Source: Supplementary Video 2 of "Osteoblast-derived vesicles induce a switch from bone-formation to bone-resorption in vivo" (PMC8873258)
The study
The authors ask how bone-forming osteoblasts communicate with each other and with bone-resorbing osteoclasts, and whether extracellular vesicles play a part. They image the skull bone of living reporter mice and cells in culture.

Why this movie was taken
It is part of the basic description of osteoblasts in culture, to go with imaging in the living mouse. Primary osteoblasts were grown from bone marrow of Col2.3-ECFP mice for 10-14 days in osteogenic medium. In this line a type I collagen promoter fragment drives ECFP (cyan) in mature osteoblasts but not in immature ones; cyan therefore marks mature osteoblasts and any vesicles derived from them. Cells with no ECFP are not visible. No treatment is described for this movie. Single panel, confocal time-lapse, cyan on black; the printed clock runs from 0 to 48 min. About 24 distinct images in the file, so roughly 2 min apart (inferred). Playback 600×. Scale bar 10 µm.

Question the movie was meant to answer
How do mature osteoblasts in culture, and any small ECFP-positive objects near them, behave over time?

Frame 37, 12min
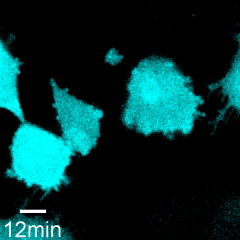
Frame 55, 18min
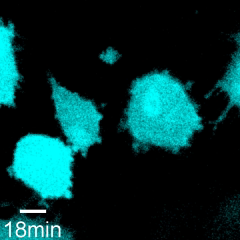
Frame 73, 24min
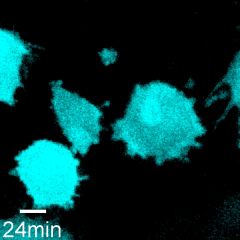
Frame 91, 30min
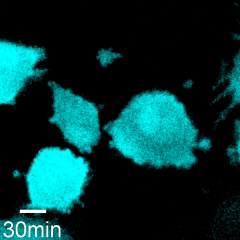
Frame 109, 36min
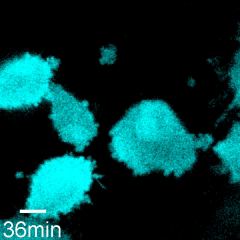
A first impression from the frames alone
The largest fragment keeps remodelling its outline for about 36 min after separation, like an anucleate cytoplast. Frames show the isolated body switching between ragged, rounded, three-lobed and pointed outlines (pointed arm at 30 min) with little net travel and without losing most of its ECFP. Established: enucleated cell fragments with actin and myosin can stay motile. Inference: it may be sealed, adherent and mechanically active, so more than inert debris. Noise and focus also alter its edge.

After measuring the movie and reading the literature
Shed bone-cell fragment keeps changing shape
In one movie, a single 6-7 micrometre piece left behind when a cultured bone-forming cell pulled away stayed in place and kept its fluorescence for at least 36 minutes while its outline kept changing, a behaviour resembling recently described active cell fragments called blebbisomes, although what drives the change was not tested.

First, what is missing. The idea that this fragment is mechanically active needs a cytoskeletal inhibitor, dyes, a fixed control and a z-stack. None is available, so cause is untested, and there is one fragment in five movies.

What is seen: a cultured mature osteoblast leaves a piece of itself behind. At 0-6 min a knob is continuous with the central cell. As the cell withdraws, the bridge thins at 9 min, and by 12 min the knob is separate even at the lowest grey level tested. It then stays within about 2 µm net until 48 min. It is about 6.5 µm across, well above the paper's 1 µm limit for small vesicles.

The outline does keep changing. There are 17 real images, 3 min apart. All 12 consecutive outline pairs overlap less than an unchanged shape with realistic noise ever did (mean 0.77 against 0.93), while two compact red bodies in Video 5 show no such excess (0 of 16 pairs). Lobes lose angular memory within one interval; the 30 min arm is not there at 33 min. Rotation fits no better than mirror images. Summed ECFP is flat, with area up and core brightness down by 16%, consistent with a sealed body flattening, on a gamma-corrected display.

What counts against: two small cyan bodies in the same movie also change more than noise predicts (6 of 9 and 3 of 5 pairs), and their brightness weakly follows the fragment's (rho 0.54 and 0.75, neither below p 0.05). Some of the change may therefore be shared focus jitter. Strong blur with extra noise covers 4 of 12 pairs. Yet the fragment's excess is the largest, and it is unrelated to its own sharpness or brightness changes. Rocking out of plane, or deformation by an unlabelled neighbour (Fig. 1g), also remains possible.

I therefore hold a live, adherent cytoplasmic fragment at about 65%.

The paper shows the fragment unmarked in Fig. 1g and at the edge of Fig. 1i, where arrowheads follow another body. It plots large vesicles as slow in vivo (Fig. 1d); the passages I read do not discuss this one.

The behaviour is a known kind. Blebbisomes arise when a retracting cell leaves an attached portion that then blebs by contractility, in normal and cancer cells, and occur in mouse bone marrow. What could be new is only the osteoblast source, which I did not find reported. Fast z-stacks with nuclear and mitochondrial dyes and a myosin inhibitor would decide it.

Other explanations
1. Noise or threshold: rejected at realistic noise (12 of 12 pairs below null minimum); only noise about three or more times the measured SD covers most pairs (4 of 12 still outside). About 1%.
2. Focus change on a rough static body: the strongest artefact. For: two small same-movie bodies also exceed noise (6 of 9, 3 of 5 pairs); signal synchrony rho 0.54 and 0.75, neither below p 0.05; strong blur covers half the pairs. Against: edge sharpness stable (0.26-0.31), deficit largest in the fragment, shape change unrelated to sharpness or brightness change, isolated arms come and go. About 13%.
3. Rigid rotation in plane: rejected; rotated consecutive fit 0.833, distant frames 0.826, mirror images 0.842. Out-of-plane rocking or tumbling: not excluded; about 6%.
4. Piece held on or in an ECFP-negative cell that deforms it. For: Fig. 1g transmitted-light overlay shows unlabelled material in the field. Against: no enclosing outline visible. About 10%.
5. Thin tether below the display's black level. Against: separate down to grey 5. About 3%.
6. Apoptotic body: no direct test; the parent stays spread and motile to 48 min. About 2%.

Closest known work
Nearest, opened: PMC11906356 (Blebbisomes, Nat Cell Biol 2025, passages). Same: large membrane-enclosed bodies lacking a definable nucleus, made in a single retraction event in which part of the cell stays attached, then contractility-dependent blebbing; made by normal fibroblasts and present in mouse bone marrow; stated not to be cell-type restricted. Differs: about 10 µm average and commonly >50 µm2 (here about 6.5 µm, 33-37 µm2); named cell types do not include osteoblasts; they tested myosin and mitochondria, here neither. What is left as new: at most the osteoblast as source, in one unperturbed example.
PMC7240733 (macrolets, opened at passages): anuclear 10-30 µm, actin-dependent, discoid bodies from LPS-treated macrophages, seen in time-lapse; their stable disc shape differs from the changing outline here.
PMC7181839 (opened at passages): osteoblast-derived vesicles taken up by osteoclasts in zebrafish; no self-deforming fragments in the passages returned.
Not opened, abstracts only: PMC11042361 and PMC12376581 (nuclei-free fragments shed by tumour cells in capillary-sized bifurcations), PMC7500557 and PMC12341899 (enucleated cells: mechanics, locomotion), PMC12540046 (blebbisome commentary).

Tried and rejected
In-plane rotation (mirror control equal). Noise and threshold nulls. Leakage or bleaching: summed signal flat. First empirical noise sample had only 3 patches, replaced by synthetic noise with SD above that measured. Earlier small-body control values (left punctum 0.90; right body 0.755) depended on cropping and were redone with one half-pixel-aligned pipeline: both small bodies exceed their own noise null, so they are no longer cited as static controls. A same-movie living-cell edge gave 1.2-3.2 px shifts, but that crop includes whole-cell movement, so it is not a clean positive control. The 2 min interval was corrected to 3 min.

